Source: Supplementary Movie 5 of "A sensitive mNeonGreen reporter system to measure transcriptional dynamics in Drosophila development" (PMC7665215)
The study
The authors build a fluorescent protein reporter for enhancer activity in living early Drosophila melanogaster embryos. Fast-maturing mNeonGreen carries nuclear localization signals and is driven by the enhancer under test plus a basal promoter. mRNA production is later calculated from the fluorescence.

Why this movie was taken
It applies the reporter to a native segmentation enhancer, Kr_CD2, from the Krüppel regulatory region. One whole embryo is filmed by live confocal microscopy, in a single panel. False colour shows fluorescence intensity (dark blue low, yellow-white high): reporter protein, expected mostly in nuclei, plus autofluorescence. The embryo's outline is bright because the vitelline membrane is autofluorescent. The supplement calls the movie a maximum intensity projection; the methods give three z-planes 7.5 µm apart per time point. One stack per min; the printed clock runs from -25 to 75 min, and the paper sets time zero at the start of nuclear cycle 14. Scale bar 50 µm. Anterior and posterior are not labelled.

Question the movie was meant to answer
Where in the embryo, and when, does this enhancer drive reporter expression?

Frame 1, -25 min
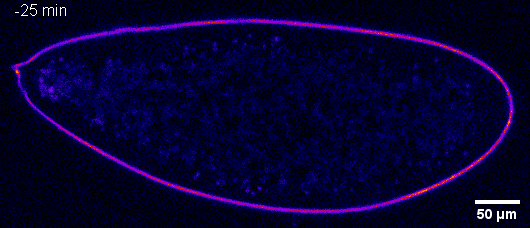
This is a Drosophila embryo in its syncytial stage: nuclei divide rapidly in one shared cytoplasm, mostly beneath the surface, and cells form only during cycle 14. In other work, maternal Bicoid and Hunchback gradients activate Krüppel, while Giant, Knirps and other gap repressors confine it to a central band. The Kr_CD2 enhancer carries part of that regulatory logic. Here it drives mNeonGreen, whose localization signals should concentrate the protein in nuclei near its site of production. Fluorescence will therefore report where the enhancer is active, but with a delay for transcription, translation and maturation, and it will accumulate rather than track the instantaneous rate.

At 25 minutes before cycle 14, the embryo is probably around cycle 12 to early 13, when short interphases leave little time to complete transcripts. No reporter pattern is detectable: the interior shows only weak, irregular grains, without a band or regular nuclear array. These grains are probably autofluorescent yolk, including the clump near the pointed end, so that clump is not good evidence of enhancer activity. The vitelline membrane supplies the bright outline. The small projection at the pointed end resembles the micropyle, which would make that end anterior, though this is tentative. Enhancer activity could already have begun below detection.

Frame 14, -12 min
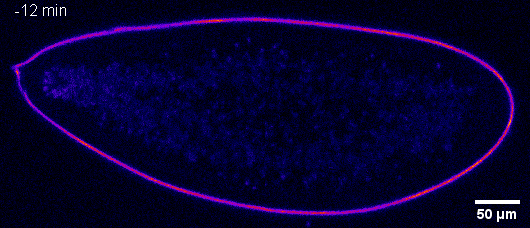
The syncytium appears to pass through a division, and the enhancer still yields no detectable reporter. No central band or regular row of cortical nuclei rises above the grainy interior by 12 minutes before cycle 14. Mature mNeonGreen is therefore still below detection, which does not rule out early transcription.

The clearest event is a brief movement of yolk through the embryo at about -18 to -17 min. The clump at the pointed end lurches inward while yolk bulges toward the surface along both mid-flanks; within two to three minutes the bulge relaxes and the clump settles about 5 µm deeper. The grains move without brightening, which supports the yolk reading. In other work, yolk-free cytoplasm builds up around cortical nuclei while yolk stays inside, and flows tied to nuclear cycles shift both. A pulse that reaches pole and flanks together is probably mitosis 12, opening cycle 13, although no nuclei are visible to confirm it.

Afterward yolk withdraws steadily from the flanks, leaving a wider clear rim by -12 min.

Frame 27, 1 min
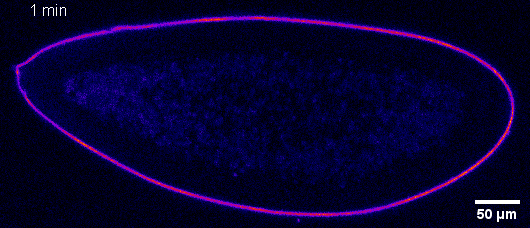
The enhancer's reporter is probably just becoming detectable as cycle 14 begins, as a faint diffuse haze in the yolk-free cortex at the pointed end. The haze rises gradually from about -6 to -4 min and by 1 min that rim is roughly one and a half times as bright as the rim at the blunt end, which does not change; the middle is also dark. The yolk clump retreats meanwhile, so it cannot be the source. No separate nuclei are resolved, as expected if reporter is scarce, still being imported, or was released by the division. Because translation and maturation take minutes, some transcription probably began in cycle 13.

Yolk keeps withdrawing: the clump moves in by roughly 20 to 25 µm, in steps around -12 to -8 and -5 to -2 min with a partial return between. In the later step yolk again bulges briefly toward both mid-flanks, at -2 min, some 15-16 minutes after the previous bulge; this fits mitosis 13. The earlier step has no such bulge and probably falls within interphase, so another cortical flow or contraction could drive it. The yolk-free cortex is probably thickening ahead of cellularization.

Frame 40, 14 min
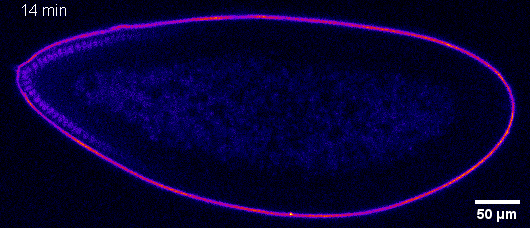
The enhancer's reporter now collects in a cap of nuclei at the pointed end rather than the central band I had anticipated. The faint haze begins to break into nuclei beneath the surface by about 2-3 min, forms a regular single row by 7-10 min, and keeps brightening through 14 min. It wraps the pole and fades along both flanks over roughly the first quarter of the embryo, while the middle and blunt end remain undetectable. Return of reporter to re-formed nuclei after mitosis 13 and new synthesis could both feed this row.

Signal at the micropyle-like end strengthens the case that this end is anterior, where Bicoid is highest in other work. Bicoid acting through this fragment, perhaps without all the repression of the full locus, could explain the cap, but this movie cannot test that. Other work finds that the two central Krüppel enhancers use different activators, one Bicoid and Zelda, the other Hunchback and Stat92E (PMC7556877), so Bicoid need not be the direct input.

The yolk tip retreats another 10 µm or so, mostly by 7 min, then nearly stops.

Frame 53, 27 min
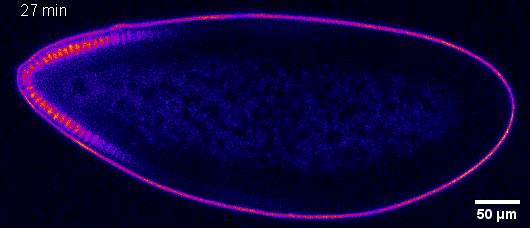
The enhancer's reporter now accumulates strongly in the anterior cap. Nuclei that were only modestly above background at 14 min brighten steadily, faster from about 18-21 min, and by 27 min the brightest rival the vitelline membrane. mNeonGreen made from an existing mRNA pool would keep rising even if transcription slowed, so the climb shows sustained net protein production, not necessarily rising enhancer activity. A weaker haze around and beneath the nuclei grows too, probably reporter awaiting import.

The signal remains graded, strongest just behind the pole and detectable to roughly a quarter of embryo length on the convex flank and a third on the flatter one. Its apparent spread may be weak nuclei crossing detection rather than the enhancer's domain expanding.

The labelled nuclei also become taller perpendicular to the surface, as expected during cellularization, when microtubules elongate them in other work.

A second domain is starting. From about 22-24 min a very faint cortical haze rises near mid-embryo on both flanks, first and more strongly on the convex one, while the posterior cortex stays flat. It is probably the first protein from the central Krüppel domain, though no nuclei are resolved. The yolk barely moves.

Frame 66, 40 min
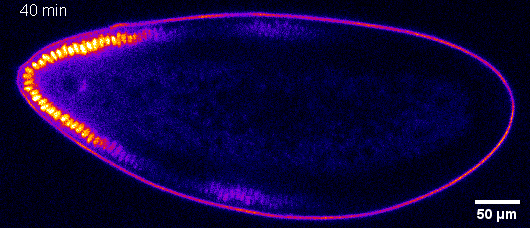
The enhancer is now clearly active in a second domain, a central band. Its faint flank haze resolves by 31-33 min into separate tall nuclei on the wider flank, a weaker match appears on the opposite flank, and both brighten most from 36 to 40 min. Signal on both flanks fits a belt around the embryo. The band peaks at roughly 45% of embryo length from the presumed anterior on the wider flank and 50% on the other. It probably reflects the Krüppel domain, where known gap repressors would keep neighbouring nuclei off, though the fainter gap in front of it does not identify the repressor.

The band lags the cap by over 20 min, through later or weaker net reporter production. The cap reaches the top of the intensity scale in its brightest nuclei. Its half-maximum edge stays put on the wider flank and moves back only about 10 µm on the flatter one, where the labelled nuclei themselves drift several micrometres, arguing against a large expansion. Anterior internal haze also grows, and a small spot beside a dark inclusion could be a yolk nucleus importing reporter.

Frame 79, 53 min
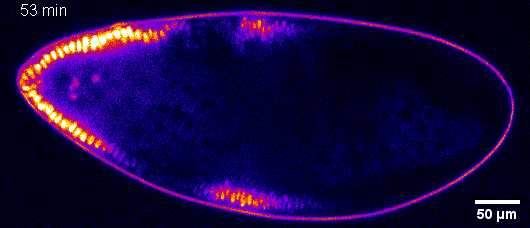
The enhancer's central band is now strongly established: its brightest nuclei reach roughly the brightness the cap had around 27 min, by about 48 min on the convex flank and 53 min on the flatter one. The cap stays far brighter and partly saturates, so this scale can no longer show how its output changes. The posterior half stays undetectable.

The embryo itself starts to reshape. From just after 40 min the cap's rear nuclei on the flatter flank slide posteriorly by roughly 25 µm, at about 2 µm/min, while those on the convex flank shift several micrometres the other way; the dim gap between cap and band narrows by about 20 µm on the flatter flank. From about 47 min nuclei at the cap's rear there leave their even row, and by 53 min some lie against the membrane while weaker ones, in and beside the gap, sit deeper. Gap tissue is therefore probably turning inward. The position, about 30-45% back, suggests early gastrulation, probably the cephalic furrow, though no cleft is resolved. Reporter edges now partly reflect cell movement. The yolk's grainy signal also clears from mid-embryo, probably displaced.

The single internal anterior spot becomes about four, supporting yolk nuclei importing reporter, though some may simply have drifted into view.

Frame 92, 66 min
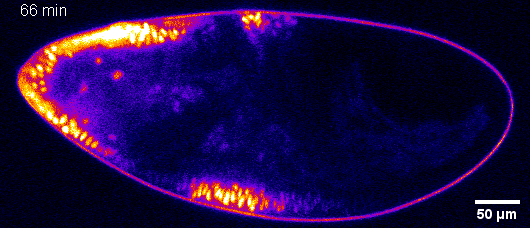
The embryo is now gastrulating, carrying the enhancer's labelled cells with it. A tail of weakly labelled nuclei tilts inward at the front of the band on the flatter flank, about 50 µm deep by 55 min and 60 µm by 60 min. It probably lines one wall of a fold: the cephalic furrow, or a dorsal fold just behind it. Cap nuclei on this flank slide another 25 µm or so toward it. On the convex flank an unlabelled wedge also pushes inward between cap and band from about 54-58 min, as expected if the furrow encircles the embryo, though invaginating mesoderm could contribute. Unlabelled tissue hollows out the yolk along the posterior flatter flank, as expected if the posterior midgut and germ band advance dorsally, so this flank is probably dorsal.

The ventral band keeps brightening and approaches saturation; its front edge moves some 15-20 µm forward, probably by cell movement. The dorsal band instead stops brightening near 57 min and loses about a fifth of its signal, perhaps as cells fold or leave the plane.

In the cap, separate nuclei give way to diffuse signal in a dorsal patch from about 54 min, then farther forward and at the pole from about 62 min. Cycle 14 mitoses, releasing reporter as envelopes open, could explain this, as could crowding or tissue overlap. Faint internal clumps may be yolk-associated reporter or internalized cells.

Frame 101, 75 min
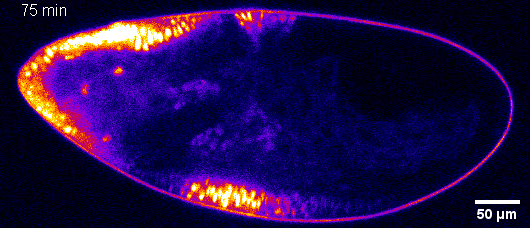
Labelled cells in the anterior cap are probably passing through the first cycle 14 mitoses. From 69 min the ventral row loses its separate nuclei to a broad haze, while at the cap's rear on the dorsal flank discrete nuclei emerge from haze. Loss and return fit reporter escaping as envelopes open, then being re-imported; cells shifting through the plane could contribute. The ventral loss therefore need not mean the enhancer switched off.

Gastrulation continues as the unlabelled dorsal hollow advances some 25 µm anteriorly, supporting germ-band extension. The dorsal part of the band dims and narrows further, and its inward tail weakens, probably as the fold changes shape or leaves the plane. The backward slide of dorsal cap cells slows to under 10 µm over these nine minutes.

The ventral band stays bright, and its front creeps forward by no more than about 10 µm. Internal clumps become brighter and gather into an arc above it; reporter-bearing yolk or internalized cells remain possible.

Overall, the enhancer yields an early anterior cap and a later central band, with no detectable posterior domain.

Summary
The Kr_CD2 enhancer probably integrates maternal activators and gap repressors, known from other work, and turns them into nuclear mNeonGreen. This reporter accumulates and lags transcription, so it records activity history. Yolk withdrew from the cortex before cycle 14, with brief flow pulses near -18 and -2 min that probably mark mitoses 12 and 13. A diffuse haze at the presumed anterior end rose above background from about -6 to -4 min; it condensed into nuclei from 2-3 min, formed a regular row by 7-10 min, and brightened as the nuclei elongated. A central band appeared faintly from about 22-24 min on both flanks, resolved into nuclei by 31-33 min, and kept brightening to 53 min, while the cap partly saturated. From just after 40 min dorsal cap cells slid posteriorly, and from 47 min nuclei left their even rows. By 53-66 min the embryo was gastrulating: folds formed between cap and band, and an unlabelled hollow advanced, probably the extending germ band and midgut. The dorsal band dimmed from about 57 min while the ventral band stayed bright. By 75 min haze replaced separate nuclei in parts of the cap, consistent with mitosis.

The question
The enhancer drives two domains: a presumed anterior cap over roughly the first quarter (ventrally) to third (dorsally) of the embryo, detectable as haze around the start of cycle 14, in nuclei from 2-3 min, and strong at 27 min; and a central band near 45-50% of its length, detectable from about 22-24 min, nuclear by 31-33 min, and strong by 48-53 min. At 1 min only the faint anterior haze is present; 53 and 75 min show both domains, without a separate posterior domain.

The movie answers clearly where and when reporter protein appears, but only partly when the enhancer acts. Transcription begins earlier by an unmeasured delay, probably in cycle 13 for the cap; stable protein hides shut-off, saturation masks late cap changes, and after about 40 min cell movements shift the boundaries. Polarity is inferred, but the micropyle-like projection and the course of gastrulation agree.

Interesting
1. The band trails the cap by over 20 min. Anterior nuclei may receive activator sooner or more strongly, or escape repression. In other work the two central Krüppel enhancers rely on different activators, Bicoid and Zelda or Hunchback and Stat92E (PMC7556877). The lag in detectable protein is certain; the cause is not. MS2 imaging of this enhancer, with Bicoid dosage changes or mutated binding sites, would separate onset from rate.

2. Bright spots appear inside the anterior, about four by 53 min, and fainter clumps form later near the ventral band. The spots may be yolk nuclei importing cap-derived reporter or transcribing it themselves; the clumps could be internalized cells. I am moderately confident about the spots, and unsure about the clumps. A histone-RFP marker, membrane label and nascent-RNA in situ would distinguish these.

3. Cap nuclei lose distinct signal in a dorsal patch from about 54 min, near the pole from 62 min and ventrally from 69 min, and small nuclei become distinct again at the dorsal rear by 70-75 min. Locally timed mitoses releasing and re-importing reporter fit, with moderate confidence. Head mitoses are reported about 20 min after gastrulation starts (PMC12527948), so the 54 min patch is early and crowding or tissue overlap may explain it. Histone-RFP, or a *string* mutant lacking these divisions, would test it.

